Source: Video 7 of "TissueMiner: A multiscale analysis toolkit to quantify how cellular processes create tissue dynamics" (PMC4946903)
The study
The authors present software that stores and analyses segmented, tracked epithelial cells from long time-lapse movies. They demonstrate it on the developing Drosophila pupal wing, measuring cell area, shape, packing, divisions and neighbour exchanges, and comparing vein with inter-vein regions.

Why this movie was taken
It is an example of the packing-geometry display. The wing is from a live pupa carrying knock-in Ecad::GFP, kept at 25°C; the underlying greyscale image shows this signal. Software-generated colours are laid over the segmented cells and report each cell's number of neighbours (legend "polygon class"): green 4, yellow 5, grey 6, blue 7, red 8. Colour is not a fluorescent marker. The paper notes that segmentation is less reliable near the tissue margin. Single panel; the red clock at lower right runs from 0.0 to 16.9 h over 201 frames, about 5 min apart. The clock is movie time, not hours after puparium formation. No scale bar is printed.

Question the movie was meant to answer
How are cells with different numbers of neighbours distributed across the wing, and does this distribution change over time, and if so where?

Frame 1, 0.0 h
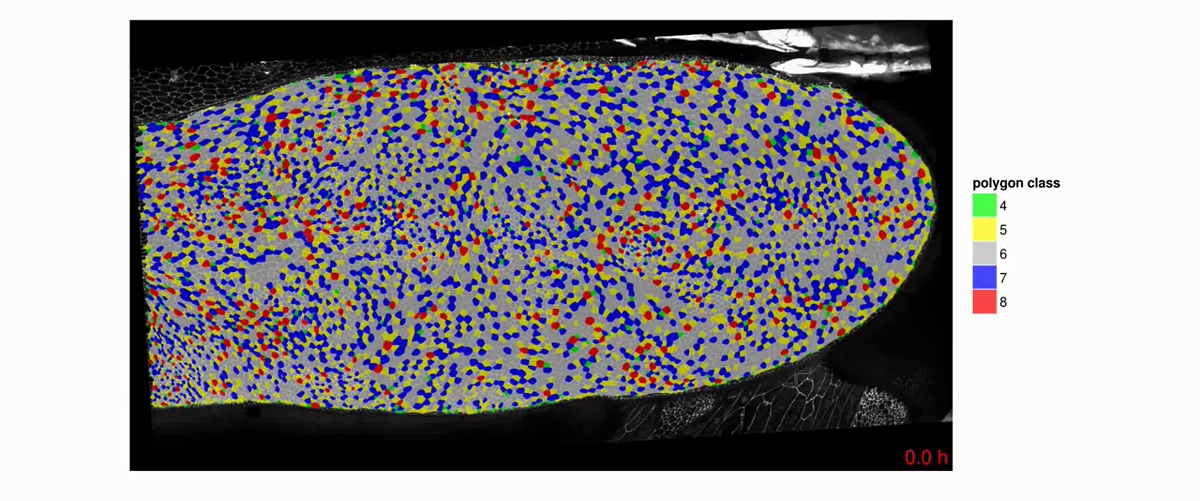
The pupal wing is an epithelial sheet whose cells adhere to their neighbours through E-cadherin belts near the apical surface, so Ecad::GFP outlines each cell as a polygon. Actomyosin tension and adhesion along these belts set the junction lengths. When a junction shrinks away and a new one grows, four cells swap neighbours; division and cell loss also change neighbour counts. Because three cells usually meet at each vertex, the average must stay near six, so five- and seven-neighbour cells largely balance one another. In other work, hinge contraction pulls on a blade tethered to the cuticle by Dumpy matrix, driving elongation, flow and rearrangement (PMC4574473), and packing later becomes more hexagonal. This movie asks where and when neighbour number changes.

At the start the tissue is irregularly packed. The hinge still fills nearly the proximal half of the imaged tissue and the blade the rest. Six-neighbour cells form a background, covering about two-fifths of the sheet, broken throughout by five- and seven-neighbour cells, often touching as paired packing defects. Eight-neighbour cells are commoner in the hinge (about 8% of its area) than in the blade (about 5%), and many are larger than their neighbours, as expected if bigger cells touch more cells; some may be preparing to divide. Four-neighbour cells are rare, and those along the margin may be segmentation errors.

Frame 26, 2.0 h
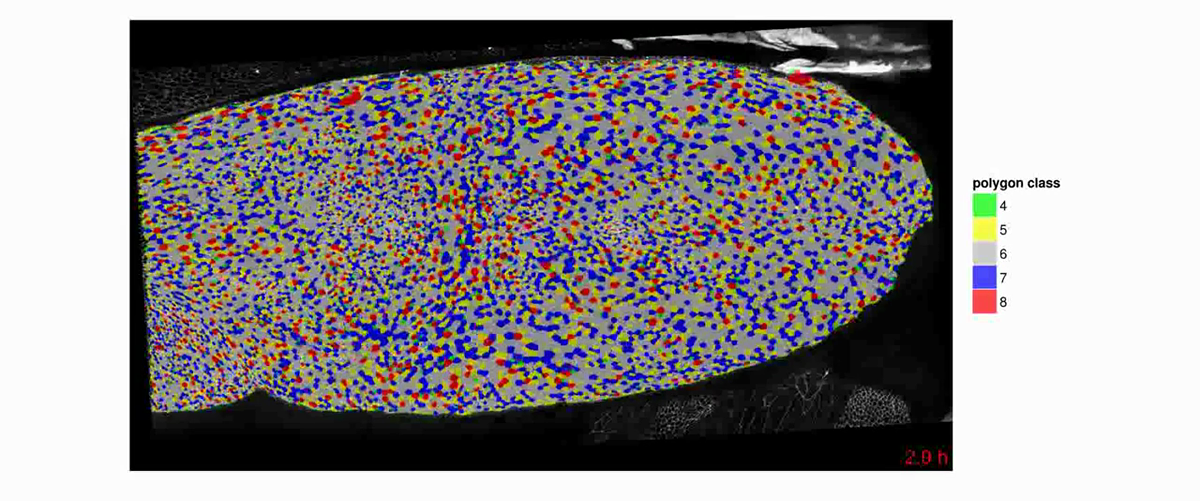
Packing becomes less ordered over these two hours, first in the hinge. Six-neighbour cells shrink from about 43% to 35% of the blade's area, while in the hinge they bottom out near 31% by about 1.3 h and begin to recover. Eight-neighbour cells peak in the hinge at about 0.9 h, at roughly 12% of its area, and are still increasing in the blade at 2.0 h. The mosaic becomes finer across the hinge and then in the blade, while the overall outline shrinks little. Cell division is the likely cause: a lineage display of this same wing shows that by 2.0 h already-divided cells cover over half of the hinge but only about a third of the blade. Each division typically gives a neighbour to two flanking cells and leaves daughters with fewer sides, so a patchy wave of divisions would create packing defects faster than junction exchange resolves them. In other proliferating epithelia, cells in mitosis average about seven sides (PMC4048254).

The tissue is also deforming. A posterior notch forms in the hinge region by about 1 h and deepens, consistent with early hinge contraction pulling on the blade. The apparent inward cut at the posterior side of the tip is lost segmentation, because the tissue margin itself stays in place. The oversized eight-neighbour patches at the anterior margin are probably segmentation errors too.

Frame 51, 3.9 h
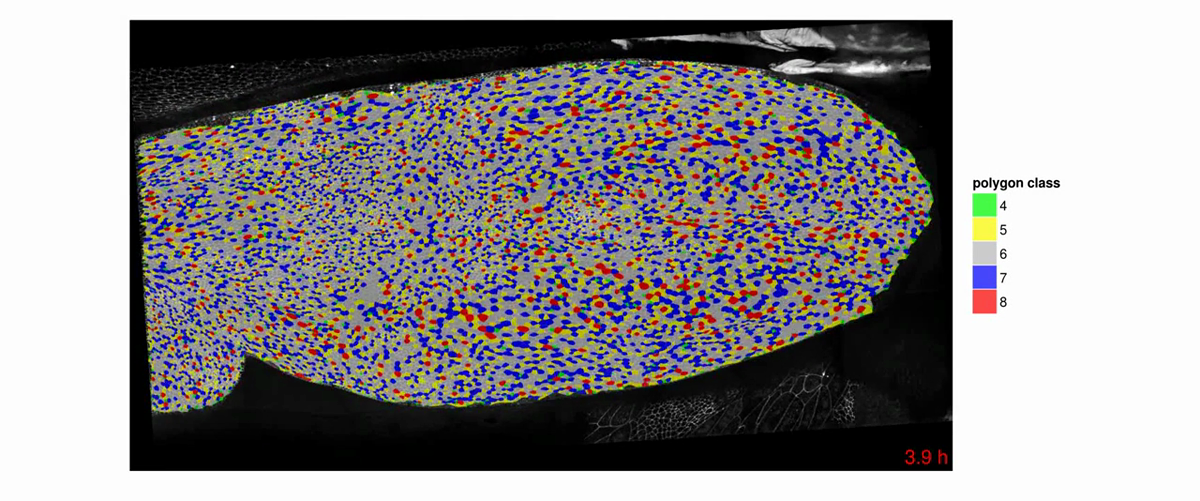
A regional difference has now emerged: the hinge is losing its highest-neighbour cells while the blade, especially its distal half, reaches its most disordered state. Between 2.0 and about 3.3 h, eight-neighbour cells fall by nearly half in the hinge and then thin out along the hinge-blade border, leaving small cells of mostly five, six and seven neighbours. In the distal blade they instead increase, and six-neighbour cells sink to about 36% of its area by 2.9 h. A coherent six-neighbour island forms by about 2.7 h in the posterior hinge, just beside the blade, and is still there at 3.9 h.

The lineage display of this wing supports a division wave passing from hinge to blade: the divided fraction is levelling off in the hinge by about 3 h but still rises steeply in the blade, where the remaining undivided cells are generally larger. So fewer new defects form proximally, while junction exchange can remove old ones.

Meanwhile the posterior notch deepens steadily, and cells beside it and in the distal blade become increasingly stretched along the proximal-distal axis, fitting hinge contraction against distal anchorage. The abrupt straight cut at the posterior tip is lost segmentation.

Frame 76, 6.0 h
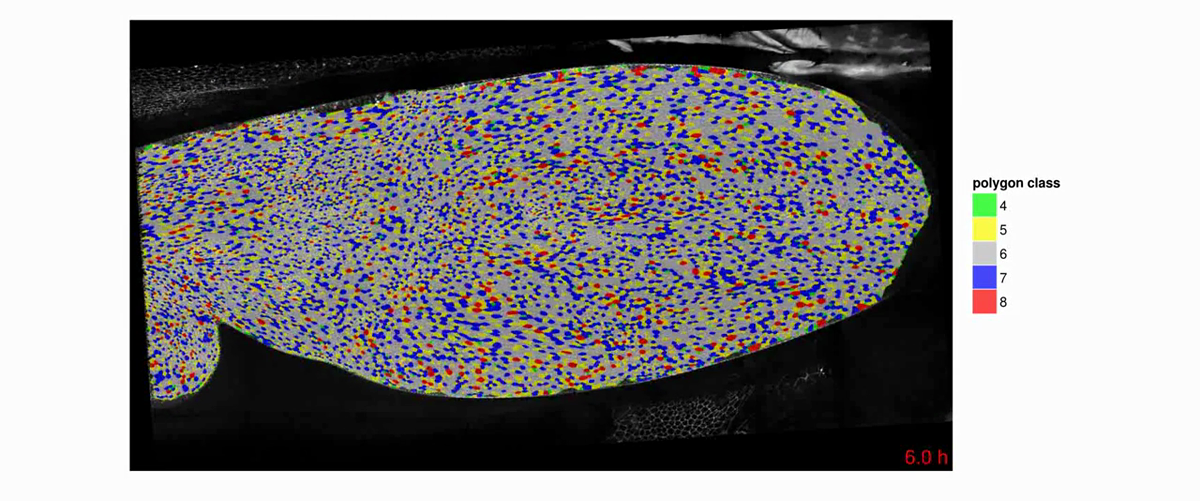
The loss of high-neighbour cells now reaches the blade. Between about 4.5 and 6.0 h, eight-neighbour cells fall by roughly a third to a half across its distal part and more modestly near the hinge, and by 6.0 h the mosaic is finer, with more six-neighbour background, especially near the anterior distal edge. The lineage display of this wing shows why: the first round of divisions finishes in the blade at about 5 h, so large cells have become smaller daughters. A second, partial round starts at about the same time, mostly between the veins and in the posterior blade, and probably helps keep five- and seven-neighbour cells plentiful everywhere. This is not yet hexagonal order.

The six-neighbour island in the posterior hinge breaks up by about 4.9 h, so it was a passing patch, not the start of lasting order. In the lobe on the hinge side of the notch, eight-neighbour cells increase from about 4.5 h. Cells are still dividing there in the companion display, so division is a likelier cause than shear alone.

The notch shifts toward the hinge and cuts deeper, nearby cells align in elongated streams, and the blade narrows slightly while its tip stays in place. This supports hinge contraction pulling against distal anchorage.

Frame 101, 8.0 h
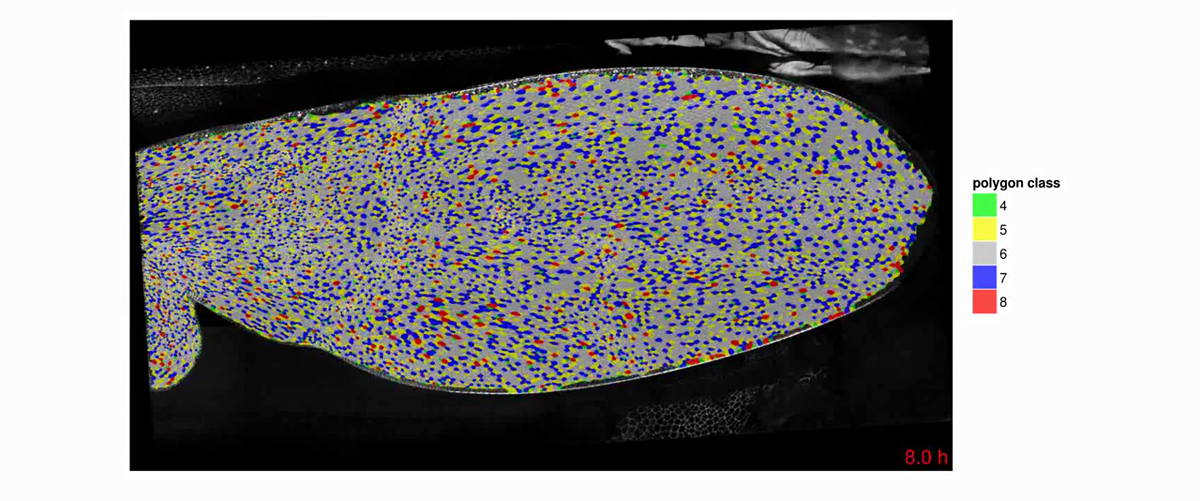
The distal blade is now clearly shifting toward hexagonal packing, while the posterior proximal blade, between the hinge and mid-blade, lags. From about 6.6 h, eight-neighbour cells become sparse in the anterior and distal blade. By 8.0 h six-neighbour cells cover about half of the distal blade, with five- and seven-neighbour cells left as smaller, scattered groups, but only about 43% of the posterior proximal blade, where clusters of eight-neighbour cells persist. The division display of this wing shows divisions dying down distally by about 7.5 h while they continue in just this posterior region, which supports late division as the main reason for the lag. The rearrangement display shows the net neighbour exchange turning from the anterior-posterior to the proximal-distal axis from about 7 h, first distally. In other work this second-phase exchange accompanies relaxation of cell shape (PMC4574473).

Near the hinge, contraction continues: the notch retreats further proximally, the adjoining posterior margin becomes concave, and cells fan out from it in stretched rows, while the tip stays anchored. This most strained region keeps mixed packing, so tissue stretch alone does not bring order. In the hinge-side lobe, eight-neighbour cells keep increasing to about 7.3 h and only then decline. Large eight-neighbour blocks that flicker along the margins are probably segmentation errors.

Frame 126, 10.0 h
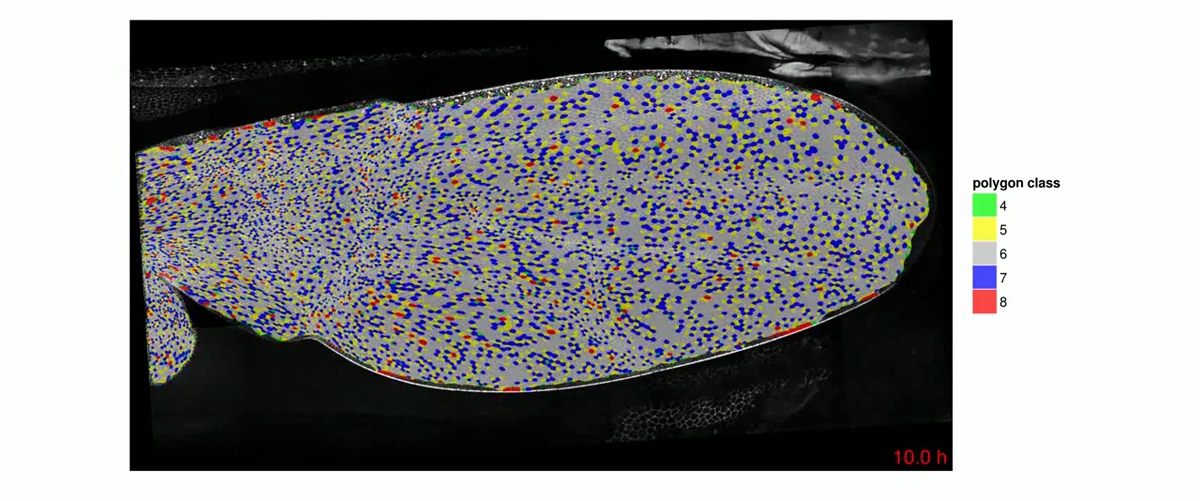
The lagging posterior blade is now catching up with the distal blade. Its eight-neighbour clusters are still clear at about 8.6 h, then thin out, and by 10.0 h only scattered cells remain on a broader six-neighbour background. In the lineage display of this wing, second divisions in this region tail off over the same period, so the clusters fade as division ends. Five- and seven-neighbour cells remain plentiful across the blade, so junction exchange has probably removed the extreme packings first, without yet producing a regular hexagonal lattice.

The hinge stays finely mixed, its small cells drawn into rows that converge on the notch. The notch retreats further, and the lobe beyond it is being carried partly out of the imaged area, so its narrowing cannot be read as a change of shape. A second, separate indentation appears at the posterior hinge-blade boundary: the concave margin sharpens into a kink from about 9.4 h, opposite a bulge on the anterior margin, so the boundary is pinching in from both sides. Continuing hinge contraction probably compresses and shears this region, and may keep disturbing its packing. Posterior blade cells just distal to the boundary are the most stretched in the blade, while cells near the tip are already rounder. The tip hardly moves, consistent with anchorage.

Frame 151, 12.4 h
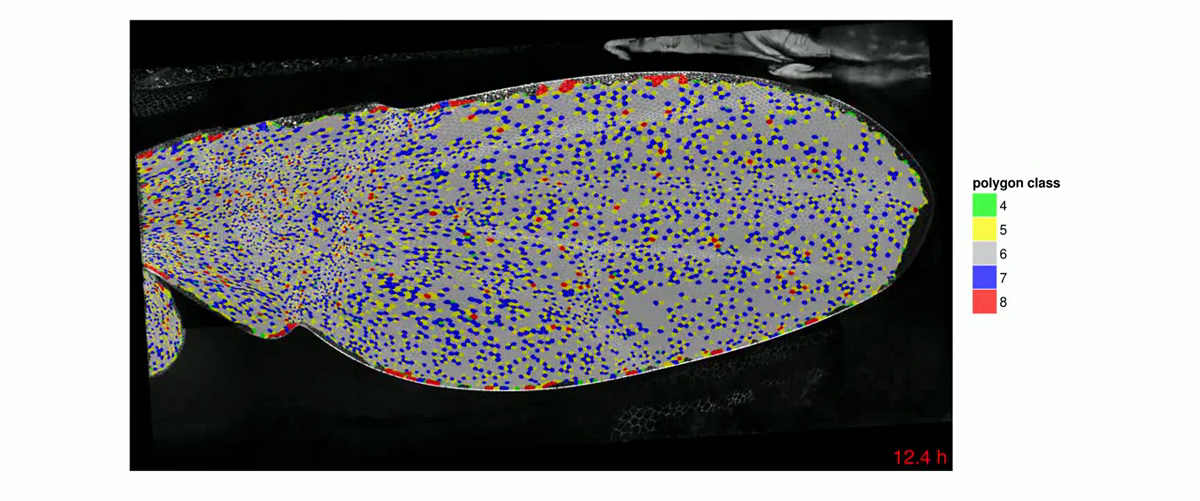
Hexagonal order now spreads through the distal half of the blade. From about 11.2 h, five- and seven-neighbour cells thin out there, leaving broader six-neighbour areas, and by 12.0 to 12.4 h a coherent six-neighbour patch stands out in the posterior distal blade, behind vein L4 and distal to the posterior crossvein. Six-neighbour cells now cover over 60% of the distal blade. Many remaining defects are isolated or in small groups, and eight-neighbour cells are sparse. Junction exchange is probably now pairing off and eliminating five-seven defects, since the lineage display of this wing shows almost no further divisions.

Distal cells have relaxed to nearly round shapes, while those in the posterior blade nearer the hinge stay stretched. The net exchange in this wing is now along the proximal-distal axis, so exchanges are probably relieving cell elongation as they improve packing, although individual swaps cannot be followed here. The stretched posterior region still holds dense five-seven clusters, so its catch-up is incomplete.

The hinge remains finely mixed with small, aligned cells. The posterior kink at the hinge-blade boundary moves slightly toward the hinge and sharpens, while the first notch reaches the edge of the imaged area. Contraction therefore continues to deform the region where order lags. This association fits mechanical disturbance but does not prove it.

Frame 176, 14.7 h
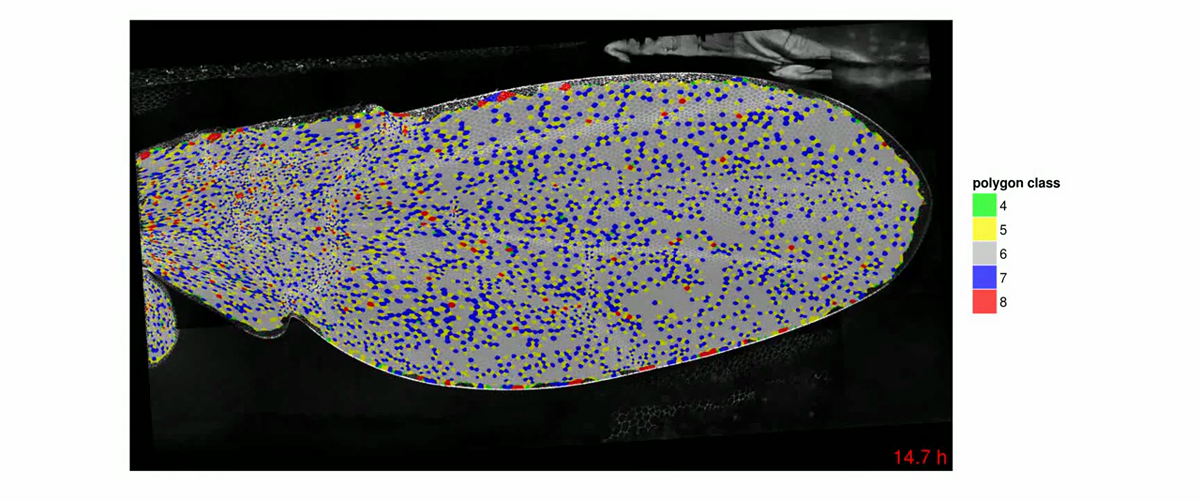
The blade's move toward hexagonal packing has slowed sharply. Between 12.4 and 14.7 h, five- and seven-neighbour cells become a little sparser in the anterior distal blade and near the tip, but six-neighbour cells over the whole blade rise only from about 58% to 60% of its area. The posterior distal patch survives, though a few defects dot it, so local packing is still being remodelled. Slow junction exchange without further divisions remains the likely cause. The posterior blade proximal to the posterior crossvein gains few six-neighbour cells and holds the densest five-seven clusters outside the hinge; its cells are also still the most stretched in the blade.

Deformation is slowing: the hinge-blade boundary moves toward the hinge at about half its earlier rate. The small lobe just proximal to the posterior kink, perhaps the future alula, becomes more rounded and hooked. Packing in the hinge stays mixed, which suggests that order does not return as soon as strain eases. A band of very small cells running along the boundary from the kink toward the anterior margin becomes more distinct, probably because cells constrict apically there. Narrow streaks of small cells in the blade coincide with the longitudinal veins L2 to L5 and the posterior crossvein marked out in this wing, so they are differentiating veins.

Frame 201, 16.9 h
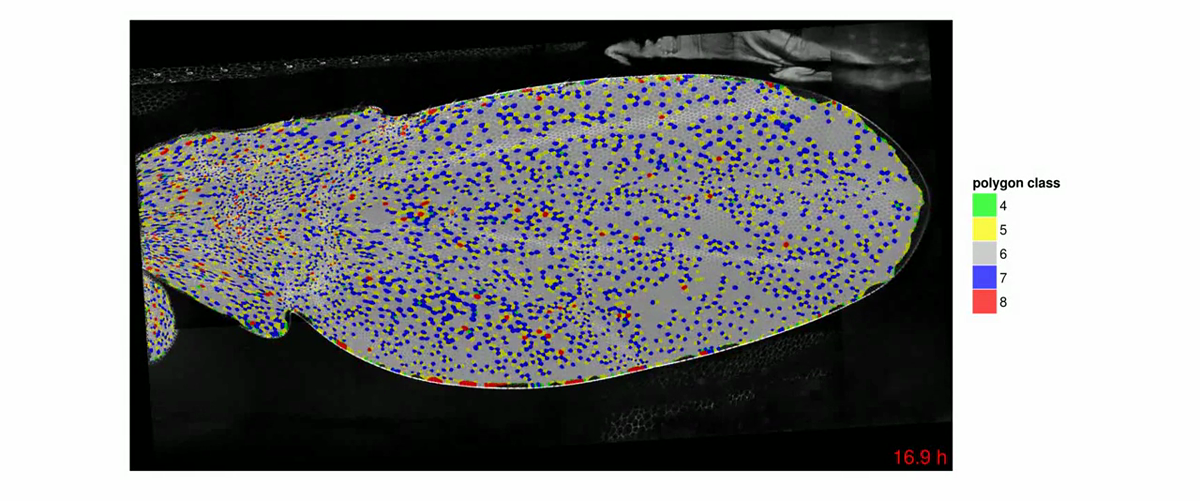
The wing has nearly stopped reshaping, and its packing has reached a plateau. The hinge-blade boundary and its posterior kink hardly move, while the small lobe just proximal to the kink curls slightly more, so hinge contraction has probably largely run its course. The posterior distal six-neighbour patch persists, with six-neighbour cells covering nearly three-quarters of its surroundings, but over the whole blade they stay near 60%. With no visible return of division and little imposed flow, the remaining defects probably lack the drive to meet and cancel.

Between veins L3 and L4, just distal to the hinge boundary, a small six-neighbour patch appears by about 16.6 h, beside a compact knot of five-, seven- and eight-neighbour cells that gathered from about 15.3 h, so both ordering and disorder are still local. The posterior blade proximal to the posterior crossvein keeps its dense five-seven clusters and some residual cell stretching, and the hinge stays mixed. Streaks of small cells along the veins sharpen; they hold somewhat fewer defects than the tissue flanking them.

Over the whole movie, eight-neighbour cells first become commoner and then decline, in the hinge first, then in the distal blade, and last in the posterior proximal blade; six-neighbour order becomes strongest distally but never complete.

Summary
The pupal wing is an epithelium whose E-cadherin junctions transmit actomyosin tension. Division and neighbour exchange set each cell's neighbour number, which must average near six. Packing starts irregular and first becomes worse: six-neighbour cells fall from about 43% of the blade's area to about 34% by 2.5 h. Disorder passes from hinge to blade, with eight-neighbour cells peaking in the hinge at about 0.9 h and in the distal blade near 4 h. Lineage displays of this wing show the first division round travelling the same way, then a second, partial round that ends distally by about 8 h and in the posterior proximal blade by about 10 h. Eight-neighbour cells thin out in the same order. From 6.6 h, and more clearly from 11.2 h, six-neighbour cells spread through the distal half, probably as exchanges remove five-seven defects, then plateau near 60% of the blade.

Meanwhile a posterior notch opens by about 1 h and moves proximally, and a second kink forms at the hinge-blade boundary from about 9.4 h. The tip stays nearly fixed, so the blade lengthens by about a third. This fits hinge contraction against cuticle anchorage (PMC4574473). Cells stretch until about 7 h, then relax, distally first, as net exchange turns to the proximal-distal axis. Reshaping nearly stops by 16.9 h.

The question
Neighbour classes start intermingled, with eight-neighbour cells commoner in the hinge. The distribution then changes by region. High-neighbour cells decline in the hinge by 3.3 h and in the distal blade by 6.0 h, while the posterior proximal blade still holds clusters at 8.0 h. Six-neighbour cells come to dominate the distal half, especially behind vein L4 and distal to the posterior crossvein (12.4 to 16.9 h). Dense five-seven clusters remain proximal to that crossvein, and the hinge stays mixed. Four-neighbour cells stay rare.

The movie answers where and when well. Percentages here are shares of area, not cell counts; margin classes are unreliable, and the causes are inferred.

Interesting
1. The most ordered and most disordered posterior regions lie on opposite sides of the posterior crossvein: six-neighbour cells end near 70 to 75% of the area distally but near 50 to 55% proximally. The proximal side divided later and stays more stretched. Yet it remains disordered about 7 h after divisions end, so late division alone is not enough. The contrast is clear; its cause is uncertain. Blocking the second division round, or comparing tension by laser ablation, would test this.

2. Ordering stalls as reshaping stops. Flow may be needed to bring defects together, but a preprint reports that wings order even when tissue shear is inhibited, and proposes that uniform cell size controls the transition (PMC13738917). The stall could then mark where size variation stops falling. I am sure of the slowdown, less of the reason. Cell-size spread and exchange rates in each region, in wild-type and *dumpy* wings, would separate the two.

3. By 16.9 h veins L2 to L5 hold more six-neighbour cells than the tissue beside them, by about 4 to 11 percentage points of area, while a knot of defects persists between L3 and L4 just distal to the hinge. Vein fate may favour order. Confidence is moderate, because vein cells are small and hard to classify. Counts from segmented cells, and vein-defective mutants, would test it.

